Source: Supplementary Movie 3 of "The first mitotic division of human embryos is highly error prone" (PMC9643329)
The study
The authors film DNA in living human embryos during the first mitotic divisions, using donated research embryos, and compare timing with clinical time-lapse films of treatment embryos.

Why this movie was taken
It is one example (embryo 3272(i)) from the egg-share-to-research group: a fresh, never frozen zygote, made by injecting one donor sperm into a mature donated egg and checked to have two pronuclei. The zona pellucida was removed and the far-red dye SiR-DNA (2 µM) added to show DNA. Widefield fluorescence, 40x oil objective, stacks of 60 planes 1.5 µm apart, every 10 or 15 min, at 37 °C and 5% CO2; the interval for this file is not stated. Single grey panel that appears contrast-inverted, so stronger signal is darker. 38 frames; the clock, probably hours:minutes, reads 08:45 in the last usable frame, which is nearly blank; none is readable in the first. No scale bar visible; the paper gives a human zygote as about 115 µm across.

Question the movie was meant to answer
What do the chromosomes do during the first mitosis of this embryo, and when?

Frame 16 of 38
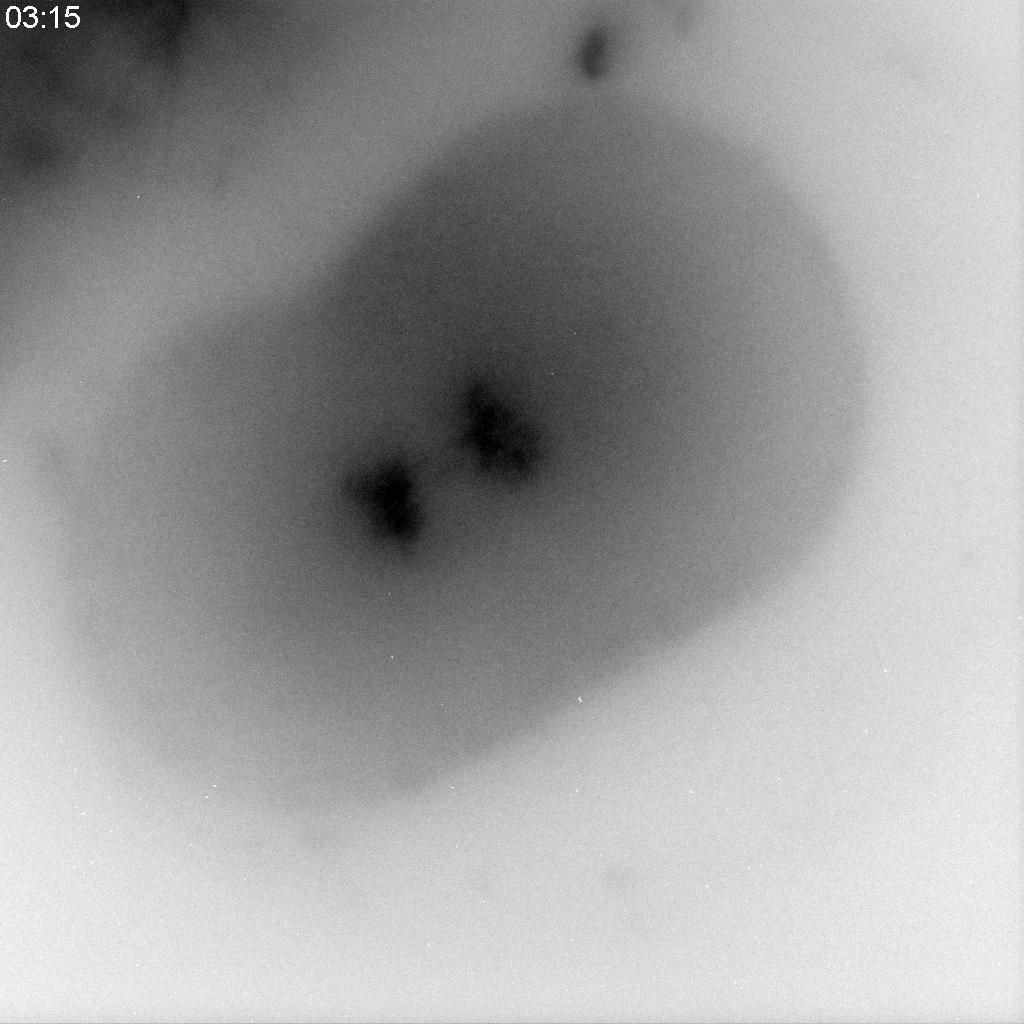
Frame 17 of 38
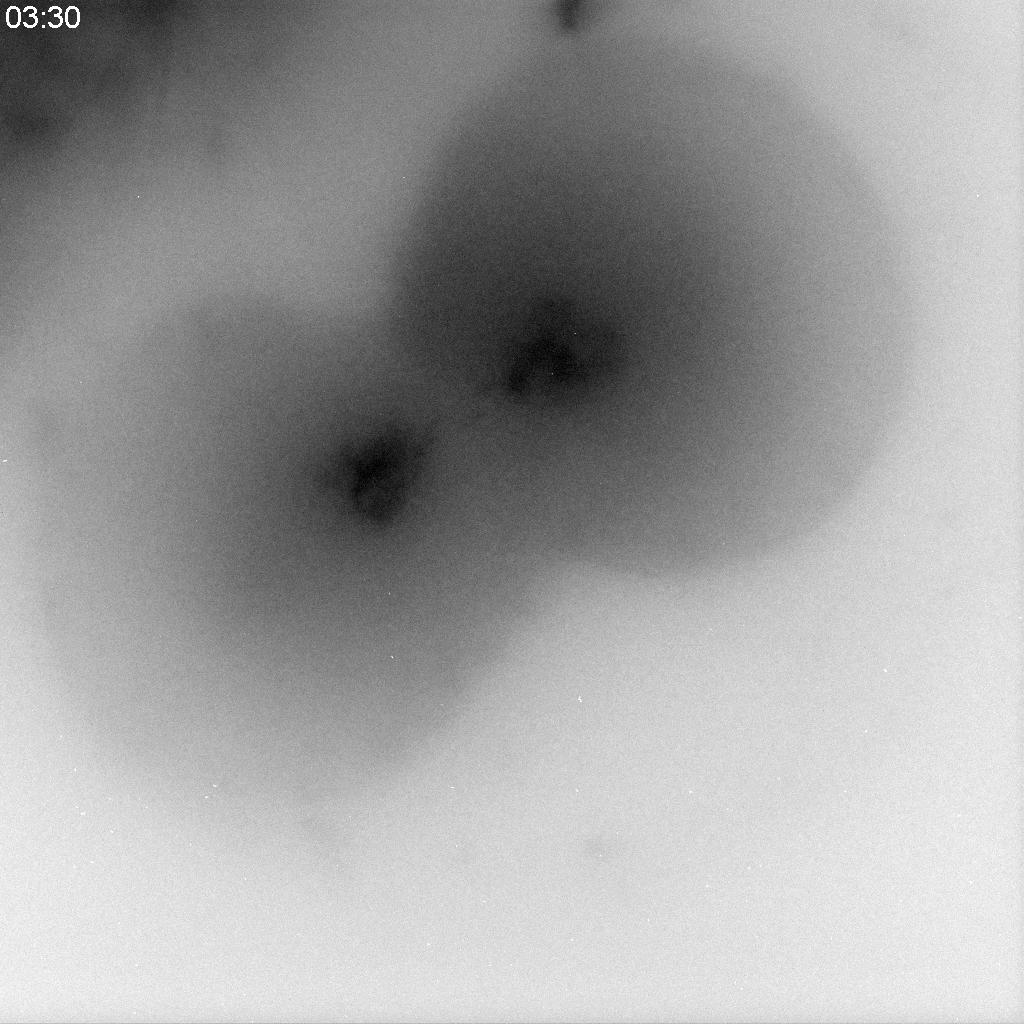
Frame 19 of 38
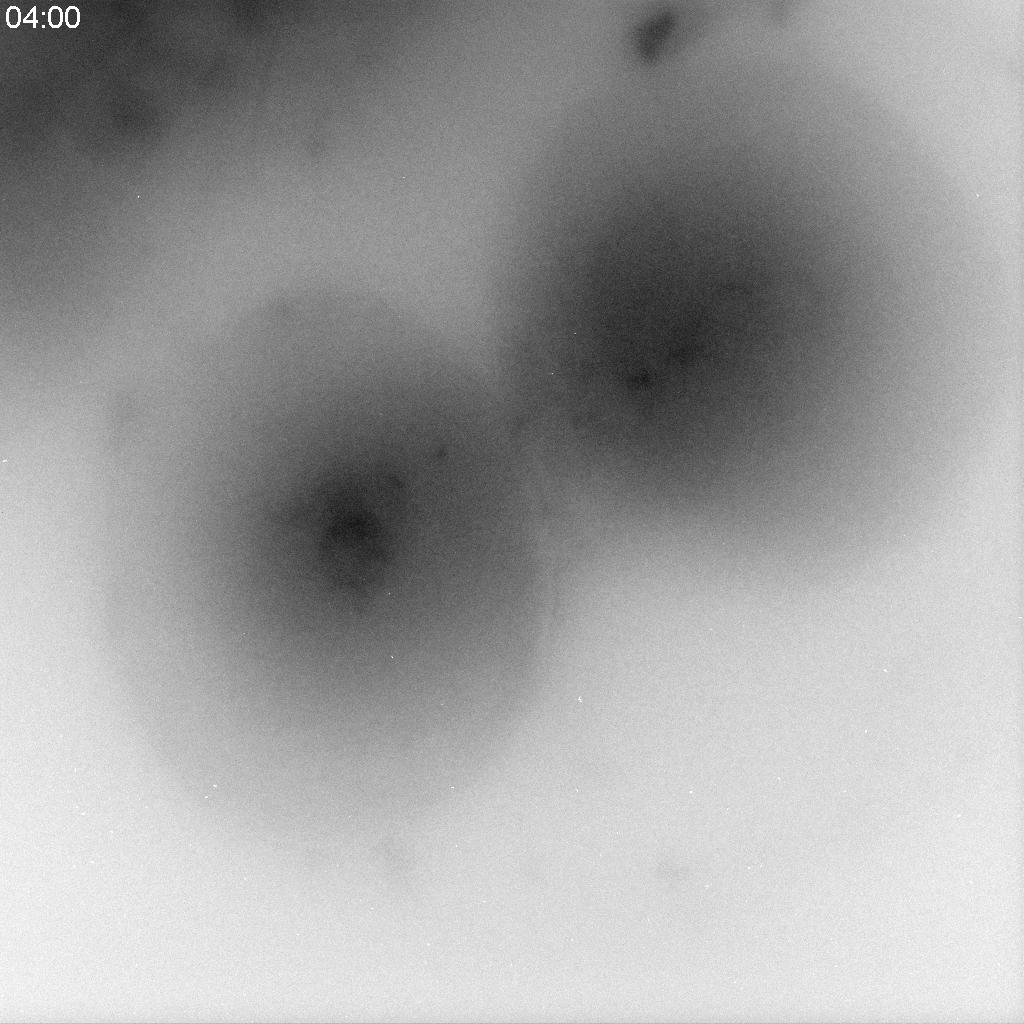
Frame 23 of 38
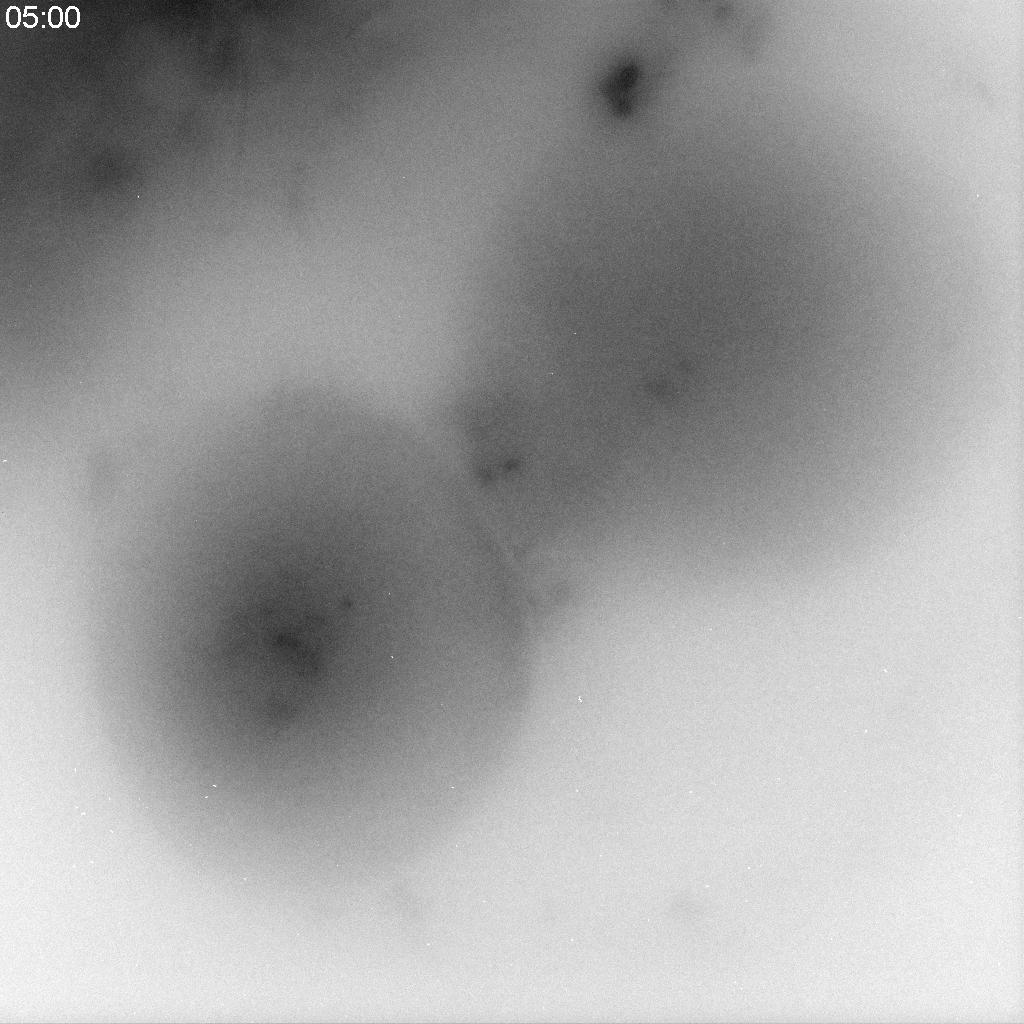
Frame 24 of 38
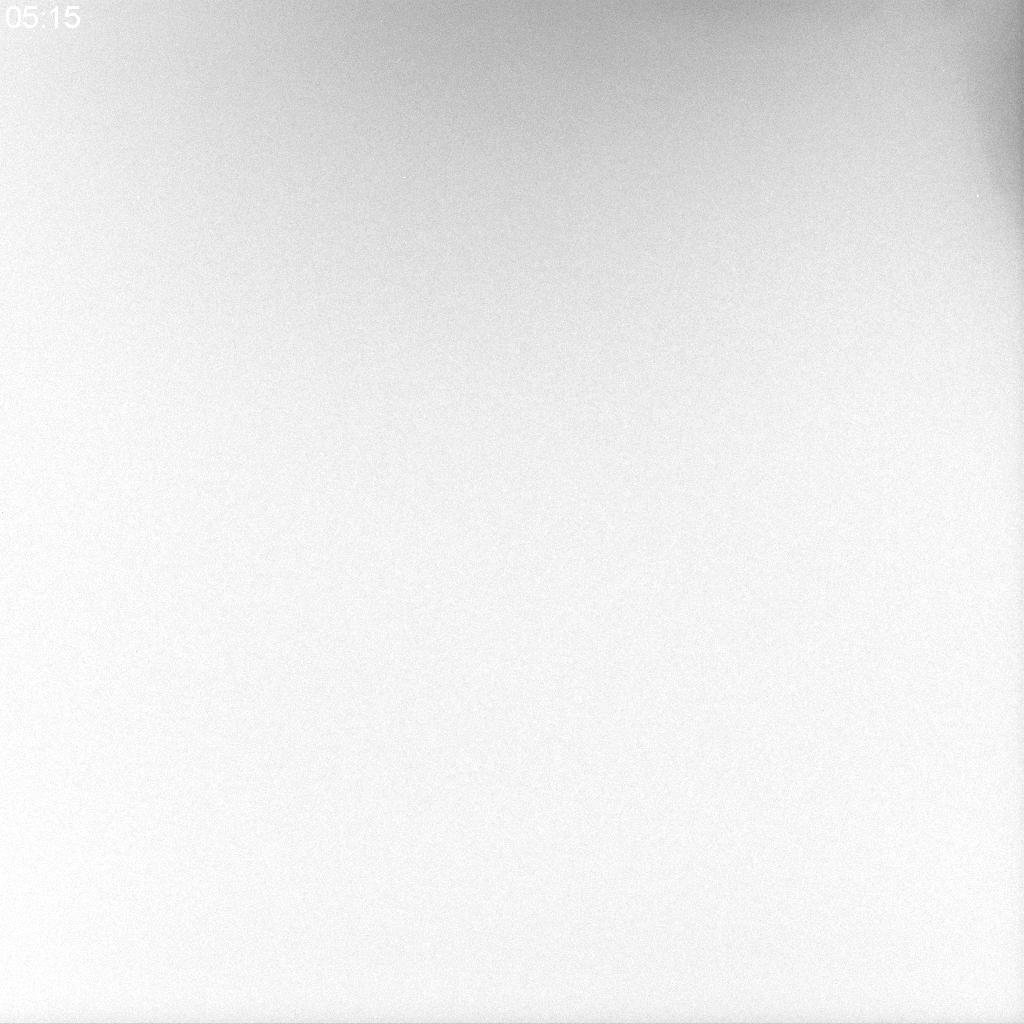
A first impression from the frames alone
DNA spots lie in a small lobe at the cleavage site and may be packaged into a fragment. Seen: from 04:15 clear compact spots sit next to the contact, and by 04:30-05:00 they appear as a close pair within a small lobe whose outline becomes clearer. They stay with the contact as the cells settle and join neither main mass. Fainter bulges appear further along the same contact at 04:45-05:00. Known: primate embryos can shed cytoplasmic fragments, some containing DNA. Inference: chromatin stranded in the closing neck may be enclosed in a bleb or fragment at the abscission site, so lagging DNA could leave both blastomeres instead of forming a micronucleus in one. A second polar body coming into view, a surface fold or focus change are real alternatives. The position on the trail's path is what makes it worth checking.

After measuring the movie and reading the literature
Stray DNA specks stay beside the cleavage site
In one human zygote that divided with lagging DNA, two DNA specks stayed beside the contact between the daughter cells for at least 45 minutes without joining either nucleus, but the film cannot show whether they sit in a pinched-off fragment or simply in one daughter cell.

Three things the claim needs are missing: neighbouring focal planes, a membrane or nuclear-envelope marker, and any view after 05:00. A test of whether the specks came from the DNA trail was inconclusive. This is one embryo and one division.

The zygote divides in two while some DNA lags behind. The authors mark a lagging strand in Fig. 1e at 03:00 and 03:30 and score the embryo that way in Fig. S1b. They do not follow the strand further in anything I read.

The first reader's spots are real. In 4 of 4 frames from 04:15 to 05:00, two compact signals sit beside the contact of the daughter cells, 2.7-5.5 um apart. Their contrast mostly reaches 13-18 grey levels (6.7 for the weaker one at first), where random places in the cell never exceed 3.5. They join neither nucleus. Other stray spots persist in both daughter cells.

Their origin is likely but unproven. At 03:45 a beaded line crosses the neck. Following the beads to 04:00 means a step of 41-50 pixels, and some spot lies that close by chance about 22-31% of the time; the next step, to 04:15, is tighter at about 5-7%. The pair's signal also doubles between 04:15 and 05:00, which would fit a body coming into focus.

The lobe is weaker still. A convex outer edge appears at 04:45-05:00, but a closed outline is seen in 0 of 4 frames. Inward, the lobe differs from the cytoplasm behind it by 1-8 grey levels, becoming darker only in the last two frames, against about 50 at the cell surface.

A polar body is less likely than lagging DNA. In Movie 1 a polar body carries about as much signal as all the chromosomes; this pair carries about 4% of its metaphase plate. Movie 7 still shows a probable polar body near a contact.

In 0 of 5 other movies is DNA clearly seen in a bleb at the furrow. Movie 4 has lagging specks followed by blebs at the same furrow, but their DNA content is not resolved.

The ordinary reading is best: lagging pieces at the margin of one daughter, perhaps becoming micronuclei, as reported in human first mitosis. Chromosomes in embryo fragments are also known, with their route unresolved. Direct enclosure at the neck stays possible. The original stacks from 03:30 to 05:00 could decide: a closed boundary would support a fragment, continuity with the blastomere would refute it.

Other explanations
1. DNA enclosed in a separate bleb or fragment, about 17%. For: rounded outer edge, spots staying with the contact, small neighbouring bulges, slightly darker lobe in frames 22-23. Against: closed contour in 0 of 4 frames, spots at the lobe's lower edge, no separation seen before the view is lost. 
2. Second polar body or other pre-existing DNA body coming into focus, about 15%. For: signal doubles from frame 20 to 23; weak link to the trail; movie 7 shows such a body near the contact. Against: in movie 1 a polar body totals about 370,000, similar to all chromosomes (266,000-384,000), while this pair is about 4% of its own metaphase plate (27,400/646,500), and an out-of-focus body would not give 2-3 um spots. No spot above about 6 noise units in the searched region in frames 3-15, but other planes are not shown. The dark body at the top edge (81,000-116,000) is a better, unproven polar-body candidate. 
3. Surface fold, cytoplasmic granule or dye debris, about 8%. Against: compact, persistent, near the trail's path.
Focus change: edge sharpness at the contact is 1.26-1.42 with no trend over frames 20-23, but the upper-right cell's edge is blurrier (0.90-0.96), and haze fading there could make the lobe look clearer.

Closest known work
Nearest opened: PMC10875028 (review, passages read): whole chromosomes or segments can be sequestered into cellular fragments in human and rhesus embryos (citing Chavez 2012, Daughtry 2019), and whether they come from micronuclei or another process is unknown. Same: the proposed outcome. Left as new, only if a fragment were proven: a filmed route straight from lagging DNA at the first cleavage neck. 
PMC8836137 (review, passages read): embryo fragments may contain whole or partial chromosomes; cytokinesis and cortical faults linked to blebs. 
PMC11199590 (passages read): lagging chromosomes in live human first mitosis becoming micronuclei; supports the ordinary explanation. 
Abstracts only: PMC5820297 and PMC10131833, chromatin trapped in the cleavage plane processed at the midbody in worms and human cells; PMC7618924, lagging chromosomes in late human embryos mostly inherited passively. 
PMC6396419 (Daughtry 2019) and PMC3535341 (tried as Chavez 2012, id from memory) could not be opened, so whether they film this route is unchecked.

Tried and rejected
Noise: rejected, contrast well above 120 random placements. In-focus polar body: disfavoured by total signal and size. Whole-image focus shift: no trend at the contact edge, but a shift within the upper-right cell is not excluded. Closed lobe boundary: looked for with transects and local means, only the outer edge found. Trail-to-spot link: blind detection confirms the beads, but the 18 to 19 step does not beat chance convincingly. A check measures at points picked from an earlier detection, so the zero distances it prints are circular and are not used as evidence. Checks failed because frames were read as colour images; repeated in a check.

